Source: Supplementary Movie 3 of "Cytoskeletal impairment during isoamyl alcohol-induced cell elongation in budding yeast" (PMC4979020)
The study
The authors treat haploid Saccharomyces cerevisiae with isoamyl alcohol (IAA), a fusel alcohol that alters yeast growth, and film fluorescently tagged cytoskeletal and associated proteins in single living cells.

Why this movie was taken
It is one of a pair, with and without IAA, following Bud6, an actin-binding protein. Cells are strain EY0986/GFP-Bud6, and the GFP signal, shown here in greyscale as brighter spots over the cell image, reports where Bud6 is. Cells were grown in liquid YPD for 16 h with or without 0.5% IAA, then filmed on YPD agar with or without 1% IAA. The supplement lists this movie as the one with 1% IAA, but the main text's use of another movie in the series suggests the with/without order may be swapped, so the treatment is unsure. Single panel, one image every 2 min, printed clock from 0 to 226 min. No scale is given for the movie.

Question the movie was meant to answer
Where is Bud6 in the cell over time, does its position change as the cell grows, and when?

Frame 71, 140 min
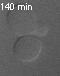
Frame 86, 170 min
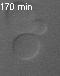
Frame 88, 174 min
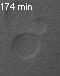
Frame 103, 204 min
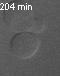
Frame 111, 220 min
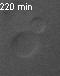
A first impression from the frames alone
Second bud stops enlarging early and no third bulge follows. Frames: the bud bulges at about 110 min, carries Bud6 at its tip at 122-130 min, then changes little in reach or width from about 130 to 226 min. It stays about half the daughter's width. The first bud grew for over 40 min and became much larger. Inference: the polarisome assembled normally, so the failure is probably in sustaining growth or in cell-cycle progression, not in choosing a site. Light damage, nutrient or drying limits, a checkpoint arrest or IAA itself could each do this. The mother and bud lie at a different height from the daughter, so growth along the viewing axis could be missed.

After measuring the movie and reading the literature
Yeast's second bud stops growing while still small
In one filmed yeast cell, apparently without the alcohol treatment, the first bud grew to full size but the second stopped widening at about half that width some 20 minutes after appearing; the cause was not tested, and filming or slide conditions are the likeliest ordinary reason.

What cannot be settled comes first: no unilluminated control, z-stack or cell-cycle marker exists for this cell, so why the bud stops is untested. That it nearly stops is well supported, in 1 of 1 measurable second buds.

The mother buds twice. Her first bud grows from 6.5 px radius at 30 min to 11.5 px at 62 min, at 10.6 px/h, and at about 68-90 min Bud6 brightens at the neck. She then gathers Bud6 at a new site and a second bud emerges at about 108-110 min. It keeps pace at first, reaching 6.5 px about 20 min after emergence, as the first bud had. From 126 to 226 min it gains only 0.19 px/h (95% range -0.06 to 0.48, 25 in-focus frames), over 20 times slower. Slow growth within that range, and lengthening along the viewing axis, remain possible. Frames focused on the mother give false small sizes and were excluded.

IAA is unlikely. Figure 4B prints this cell as the -IAA control and ends at 114 min; Movie 4 is the elongated cell, so the supplementary labels are swapped.

The first reader's view, that Bud6 assembled and growth then failed, fits the order of events. Whether the fault lies in this bud or in shared conditions is open. The daughter shows no bud for roughly 150 min, which might suggest a common stop, but daughters in Movies 1 and 7 are equally late. Its size may still have risen slightly at 92-140 min, and later fits drift downwards with focus. In Movie 1 the mother completes a second anaphase about 110 min after the first, which speaks against filming always halting the cycle. In Movie 7 the second bud leaves the crop; its daughter still grew slightly before 140 min.

A brighter second neck at 142-162 min could mean the small bud divided. It disappears as focus jumps, and a later mother-focused frame is almost as bright, so it proves nothing.

Progressive growth loss under blue light is established in yeast (PMC7718758). It, drying or temperature is my leading guess at about one in two, with no dose or filming temperature reported. The paper does not describe the stall. What is left as new is a single example in a control film, useful mainly as a caution against treating its later half as normal growth.

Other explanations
(1) Arrest particular to bud 2 or its mother, e.g. a checkpoint, p about 0.2. For: Bud6 marks the site at about 94-108 min and the tip to about 130; Movie 7's daughter kept growing slightly at 66-140 min, 0.82 px/h (0.48-1.09), so unbudded daughters can grow while filmed. Against: one cell, no spindle, nuclear or septin marker.
(2) Growth hidden along the viewing axis, p about 0.12. For: mother and bud lie in a different focal plane and focus jumps. Against: a bud growing evenly would also widen; sharp discs at 170-196 and 220-226 min are the same size. Not excluded without z-stacks.
(3) Bud 2 completed its cycle while small, p about 0.12. For: signal near its neck rises from 13.5 (134 min) to 19-22 (142-162), while the first-cycle neck was 20-29 at 68-90 min. Against: it drops between 162 and 166 min when focus jumps, and mother-focused 214 min gives 19.6. Not separable from focus.
(4) IAA, p about 0.05: Fig. 4B prints this cell as -IAA; Movie 4 is the elongated one.

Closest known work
Nearest, opened: PMC7718758, excitation light reduces S. cerevisiae growth by cumulative dose, worst in violet/blue, onset dose-dependent. Same: organism, light type, late growth loss. Differs: population rates in microfluidics. Left as new here: only one example of a single bud that stalls in a published control film, with unknown dose. Also opened: PMC3561091, nitrogen starvation gives Swe1-dependent G2/M delay, probably from insufficient bud growth; differs in medium. PMC9217925, single cells grow in linear segments, about 94 min mean in S/G2/M; no lasting stall in the passages read. PMC4951512, review of polarisome and Bud6; no stalled bud in the passages read. Search only: PMC7876276.

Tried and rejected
Whole-group stall inferred from the daughter: weakened, because daughters in Movies 1 and 7 are equally late to bud and the main daughter's fits carry focus error. Second-neck Bud6 as hidden cytokinesis: not separable from focus. Repeated frames: none. Movie 7 daughter size after 140 min: the fit fails (radius scatter 7-14 px), so it was discarded; Movie 7 bud 2 cannot be sized because of crop. Same fit in Movie 7 does recover its first bud's growth (10.5 to 13 px, 38-62 min).

